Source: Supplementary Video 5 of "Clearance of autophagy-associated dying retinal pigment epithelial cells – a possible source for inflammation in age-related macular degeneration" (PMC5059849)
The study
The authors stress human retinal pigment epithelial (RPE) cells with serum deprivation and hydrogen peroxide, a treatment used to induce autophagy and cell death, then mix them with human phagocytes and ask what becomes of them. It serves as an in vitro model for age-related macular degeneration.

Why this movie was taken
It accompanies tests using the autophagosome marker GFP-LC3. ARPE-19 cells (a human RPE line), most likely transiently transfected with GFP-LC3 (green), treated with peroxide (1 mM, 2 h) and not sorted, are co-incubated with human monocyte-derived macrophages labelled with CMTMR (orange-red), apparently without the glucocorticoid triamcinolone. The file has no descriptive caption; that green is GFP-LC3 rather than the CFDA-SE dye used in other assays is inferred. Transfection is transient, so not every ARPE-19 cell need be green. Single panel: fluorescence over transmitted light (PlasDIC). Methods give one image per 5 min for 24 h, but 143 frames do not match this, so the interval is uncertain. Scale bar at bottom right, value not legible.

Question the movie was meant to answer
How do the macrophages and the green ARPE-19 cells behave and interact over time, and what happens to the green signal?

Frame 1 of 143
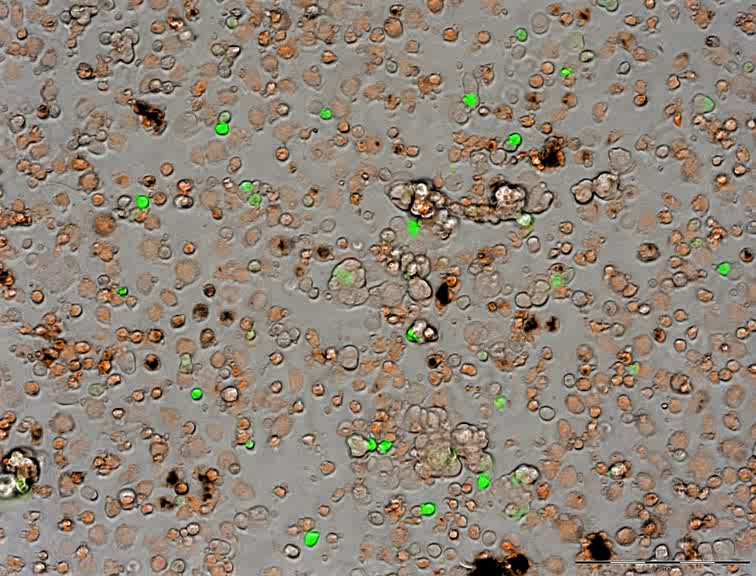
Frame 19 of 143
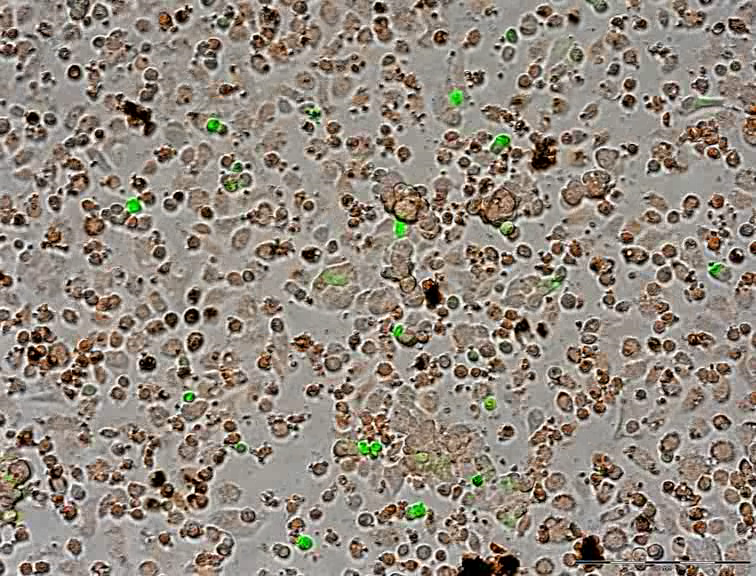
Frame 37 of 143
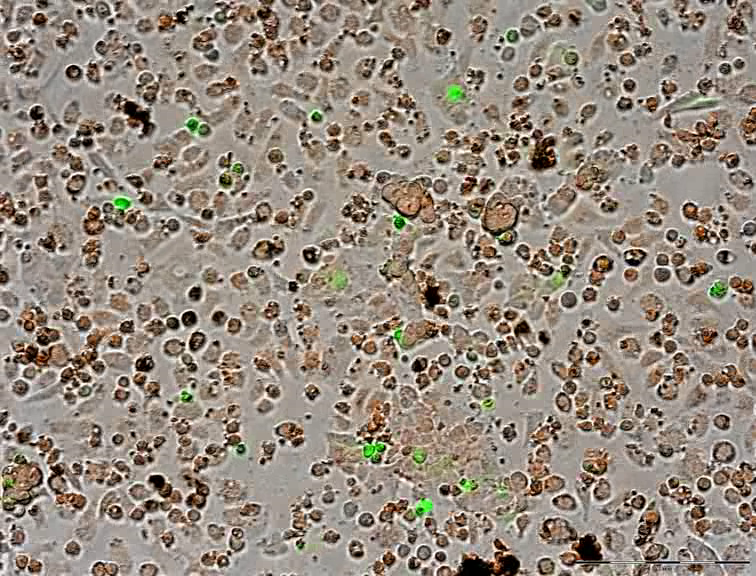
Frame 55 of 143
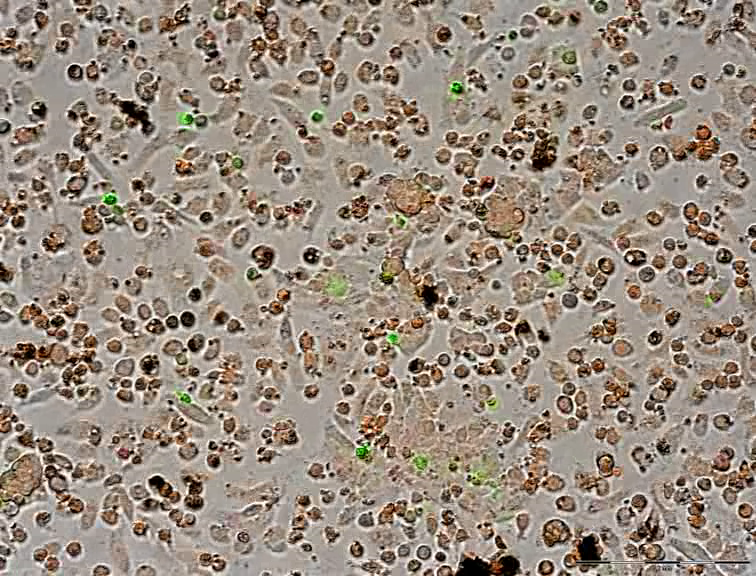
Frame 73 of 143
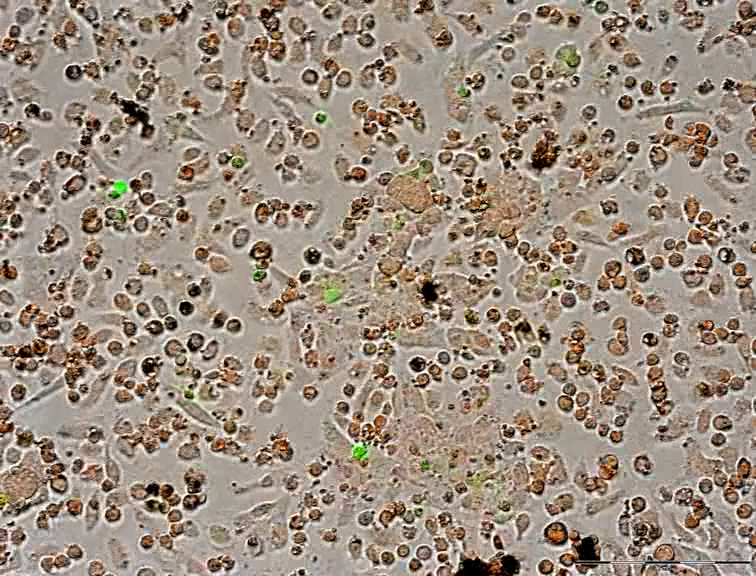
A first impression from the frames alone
An unlabelled pale cell meets a dying GFP-LC3 cell, spreads into a spindle while keeping contact, and the reporter fades at its tip: possible uptake by a neighbour rather than a bulk-field macrophage. Seen: the two cells are separate at frame 1 and touching by about 13. The GFP-LC3 cell turns ragged at about 21 and condenses on the pale cell's edge. The pale cell flattens, is a spindle by about 53, and keeps the shrinking green body at its tip until the signal is nearly gone around 78-90. The spindle end and its surroundings look faintly green around 65-91, before the background jump at 94. Established: RPE cells are phagocytes, and epithelial cells can clear dying neighbours. Inference: this is one of the longest-followed contacts in the movie and may be slow uptake by a surviving ARPE-19 cell, which a macrophage-centred reading would miss. The spindle could also be a macrophage, or simply an anchor for leaking debris.

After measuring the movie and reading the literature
Pale spindle touches dying green cell, uptake unproven
One pale cell meets one dying green cell, stretches into a spindle and stays beside it while the green fades, but the lost green does not build up through the spindle and other green cells fade without such a partner, so uptake by this neighbour is not shown.

First, what could not be tested. The movie is one compressed colour overlay without z-sections, raw channels or a marker for the spindle, so whether any green is inside it, and which cell type it is, cannot be settled.

What is seen, in one pair. A round GFP-LC3 cell and a larger pale cell start about 33 px apart and abut by frames 11-13. The green cell turns ragged around 21. The pale cell flattens by 33, becomes a spindle by 49-53 and stays at or beside the green remnant. Green is roughly stable from 33 to 65, then falls to 20 units by 81, before the display step at 94. The first reader's description holds.

Does the spindle gain the green? As the body loses about 7,300 integrated units, most of the spindle moves from 2.8 to 3.6 per pixel, within the range of random masks; full transfer would add about 18. Middle and tail are flat: 3.7 to 3.3 and 3.6 to 3.3. The tip, however, rises from 2.6 to 5.6 and remains near 5 through frame 120. That counts for a small local transfer, although the tip borders the remnant, read 6.4 earlier in 37-44, and colour in this file bleeds between blocks. Some green also extends away from the spindle in 57-73. The same measure reads 8.4 in a greener spindle of Video 7 at frame 58, so a body-wide gain of that size would be visible. Fast digestion or quenching would not.

Is the fading special to this contact? Fourteen other distinct green cells in this movie fell below the same threshold, 11 earlier than frame 81 and 3 later. At least 4 of the 14 show no spindle or flat cell touching them in the three frames shown for each; several others lie on aggregates and cannot be judged. Fading therefore does not need a spindle. Its cause is untested.

Does it repeat? One Video 7 pair, among 4 movies opened, has the same shape and timing, but its pale cell was already faintly green beforehand. In that sorted sample this suggests, by inference, a dim ARPE-19 neighbour, not uptake. One cluster in Video 6 shows no spindle.

What is known. The source paper already reports living ARPE-19 cells engulfing dying ones by flow cytometry, but cites this movie for macrophages. Live fibroblast peers engulfing dying peers is also published. What remains is a real contact, most likely with a bystander or anchor, that neither adds evidence for the published idea nor excludes slight uptake at the tip.

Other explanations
1) Partial uptake or nibbling by a surviving ARPE-19 cell: about 12%. For: long contact, weak lasting tip tint, ARPE-19 can engulf. Against: middle and tail flat; remnant outside; identity unproved. 2) The spindle is a macrophage taking it up: about 8%. For: orange excess 27 at frame 1 and 17.5 at 17, about the field's 90th percentile. Against: aggregate cells span -12 to +30, so no identification; same lack of body-wide green. 3) A round neighbour at (208,393) takes some: about 10%. For: 1-2 up to 9-11 between frames 49 and 93. Against: 3.0 at 98, 9.7 at 120, -0.9 at 143; likely affected by chroma bleed and moving neighbours. 4) Display or bleaching alone: about 5%; cells fade at frames 4-110 and some never, and the step at 94 is too late.

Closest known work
Nearest: PMC5059849 (source, opened). Same: ARPE-19 uptake of dying ARPE-19; differs: population flow cytometry, no single pair followed. PMC6796833 (opened): live NIH3T3 peers engulf dying peers; other cells and death triggers. PMC6412543 (opened): macrophage uptake of dying hESC-RPE; cites Petrovski 2011 on nonprofessional clearance of ARPE-19 (not opened). PMC5712531 (abstract only): epithelial efferocytosis long known. Left as new: one described contact, without proof of uptake.

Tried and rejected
Orange tint as identity: rejected, overlapping. Spindle tint as distinctive: rejected, other pale or spindle cells span -1.6 to +6.0 at frame 73. My first statement that many fading cells lack a spindle was uncounted; replaced by at least 4 of 14, three frames each. My first mask left out the tip; adding it found a +3 rise, now reported. Video 7 as proof of uptake: rejected, green came first; its readings are noisy (near end 49.7 at 74 when the body overlaps). Round neighbour as engulfer: left open.

